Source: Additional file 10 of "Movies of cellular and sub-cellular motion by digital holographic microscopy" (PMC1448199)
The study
The authors record holograms of microscopic specimens with a pulsed 532 nm laser and a CCD camera, then compute amplitude and phase images from each hologram, choosing the focus numerically. They test what this method can show in test targets, blood cells, swimming microbes and cultured cells.

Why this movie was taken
It is one of five matched movies (hologram, amplitude, phase, unwrapped phase, 3D optical profile) of living mouse-embryo fibroblasts (3T3). This is the amplitude version: brightness gives the calculated amplitude of the transmitted light, not a fluorescent marker and not cell thickness. No stain, genetic change or treatment is described. It is a time lapse of selected frames, only 4 in this file; the interval and total duration are not stated. The image area is 170 × 170 µm (about 0.37 µm per pixel if it fills the frame). No clock or scale bar is known. The first and last frames supplied appear almost wholly black, so the content could not be checked against the caption.

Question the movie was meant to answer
What can be seen of living, unstained fibroblasts in holographic amplitude images, and what, if anything, changes between frames?

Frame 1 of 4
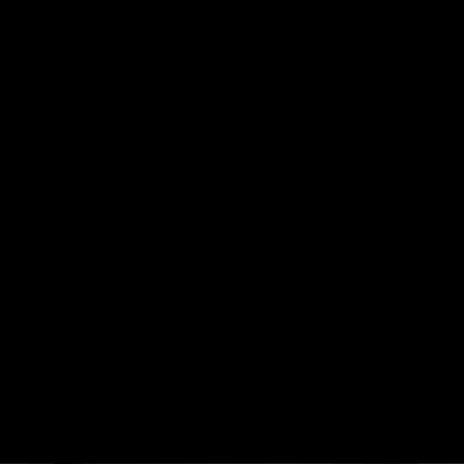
The system is a culture of living 3T3 fibroblasts, cells derived from mouse embryos that attach to their substrate and spread; the authors describe these as migrating. In other work, branched actin filaments growing against the membrane push the cell edge forward, myosin II pulls on the actin network in the lamella just behind it, and focal adhesions pass that pull to the substrate (PMC6635457). Without pigment or stain, a fibroblast absorbs very little 532 nm light and mainly delays it, because its cytoplasm has a higher refractive index than the medium (most living cells are close to transparent, PMC8703719). In an amplitude image, a spread cell in focus should therefore be nearly transparent, with contrast mostly from scattering at its edges, nucleus, vesicles and lipid droplets.

The cells cannot be read from this frame, which shows no outline, nucleus, lamella or granule. The blackness is not absorption by the fibroblasts, since bare medium between them should transmit light; the image was not decoded, and the faint straight streak is the start of one image line, stretched by that fault. The matched optical-thickness movie does show what was there, if its first frame is the same moment. Roughly a dozen fibroblasts are spread on the substrate, several joined by contacts and thin processes, with bare substrate between them. A long spindle-shaped fibroblast ends in a tapering process at one end and a narrow tail at the other, a shape that suits a polarised cell. The culture's state is therefore spread and well attached, but its amplitude contrast remains unseen.

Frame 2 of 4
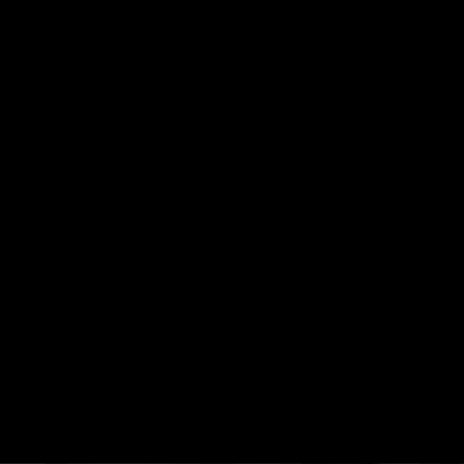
The fibroblasts remain unreadable in amplitude, so this frame cannot show whether they spread, retracted, divided or moved. No cell margin, nucleus or granule has appeared. The faint streak has become dimmer on average but brighter along about two fifths of its length, so even its change has no single direction. It is a fragment of one image line stretched by the decoding fault, and should not be taken as a stress fibre, a retraction fibre or cytoskeletal remodelling.

The lack of visible change is not evidence that the cells are still. In the matched optical-thickness movie, over what should be the same interval, the long spindle-shaped fibroblast draws in its narrow tail by about 10 µm while the front of its thick body advances about 6–9 µm toward the tapering process, if both movies cover the same 170 µm field. Most measured neighbours shift by no more than about 3 µm, so the image as a whole has not drifted. This is front-led movement with rear retraction, probably powered by myosin II contraction as the tail's adhesions let go, although neither is labelled. The unknown interval rules out a rate.

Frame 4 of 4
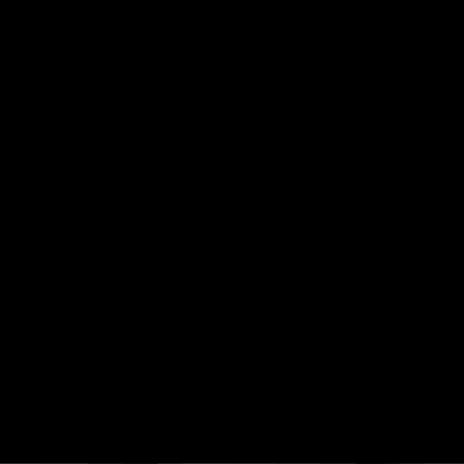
The fibroblasts' amplitude image stays unavailable to the end of this file: neither this frame nor the skipped frame 3 shows a cell margin, nucleus or vesicle, so no spreading, retraction, division or migration can be reported from it. The streak is now brighter than in frame 2 along about four fifths of its length, and brighter on average than in any earlier frame. Because it is only a stretched fragment of one image line, that rise says nothing about actin bundles or retraction fibres.

The matched optical-thickness movie suggests that the same spindle-shaped fibroblast goes on migrating over this interval. Its tail shortens further, to about 25 µm of retraction in all since the first frame, while its front gains only a few more micrometres, close to the measurement limit. The cell keeps its connection to its neighbour, and that junction has been carried forward with the body since the first frame, so this looks like one cell translocating within a connected group. In other work, fibroblasts migrate discontinuously, with transient protrusions and abrupt retractions of a narrow trailing edge (PMC10881163), which fits a tail that shortens more than the front advances.

The question about amplitude contrast is unanswered here. Near-transparency of the fibroblasts cannot be the cause, because transparent cells would leave a bright field, not a black one. An intact copy could separate scattering by granules and cell edges from the phase delay caused by cell thickness and refractive index.

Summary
Living 3T3 fibroblasts hold their substrate through adhesions, push the cell edge forward by actin polymerisation and pull with myosin II (from other work, PMC6635457). Unstained cytoplasm absorbs little 532 nm light, so a spread fibroblast should be nearly transparent in amplitude, marked mainly by scattering and diffraction at its margins, nucleus, vesicles and lipid droplets.

None of this can be followed in this amplitude file. All four frames are black except for one line at the image edge, so no fibroblast margin, nucleus or granule can be seen. The streak dims on average to frame 3 and is brightest in frame 4, but it is a short piece of one image line, stretched across the field by a decoding fault.

The matched optical-thickness movie is intact. It shows roughly a dozen spread fibroblasts, several of them connected. If its frames are the same moments and field, one spindle-shaped fibroblast draws in its tail by about 25 µm over the four frames while its body advances about 10–12 µm, mostly between frames 1 and 2. Most measured neighbours shift by no more than about 3 µm. Without a known interval, no rate can be given.

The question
This file does not answer the question. It cannot tell us which structures living fibroblasts reveal in amplitude, or whether those structures change. The darkness says nothing about the cells' transparency or health: near-transparent fibroblasts in bare medium would leave a bright field. The changing streak is not cytoskeletal remodelling. Nor were the cells still, because the optical-thickness movie shows at least one of them migrating. The matched hologram, phase and unwrapped-phase movies fail in the same way here, so the expectation that margins, nuclei and vesicles carry amplitude contrast remains untested.

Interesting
The amplitude frames support no biological observation. One finding comes from the optical-thickness movie, and two questions need an intact copy.

First, the migrating fibroblast's tail shortens more than its front advances, and the junction with its neighbour moves forward with it. In other work, fibroblasts retract a narrow trailing edge irregularly and abruptly (PMC10881163). Contraction at the rear probably drives the shortening, but nothing here reports myosin. Shorter, known intervals with blebbistatin or a ROCK inhibitor would test this, with a paxillin marker to show whether tail adhesions release first. In that movie, one cell's apparent pit in frame 1 is probably a phase-unwrapping error, since the cell is thick in the next frame, and a drifting background makes thickness changes unreliable.

Second, do scattering granules move inside the fibroblasts? Directed runs would suggest motor transport along microtubules, and random jitter would suggest diffusion. I have no evidence either way. Granules could be tracked before and after nocodazole, with lipid or lysosome dyes to identify them.

Third, would changes at the cell margin in amplitude reflect lamella movement or only a change of focus? A ruffle lifting off the substrate could alter edge contrast, while a spreading lamella should also change the phase delay. This is a guess from optics. Refocusing each hologram numerically and comparing it with phase would separate the two. Inhibiting Arp2/3 with CK-666 would then test whether branched actin drives any real movement.

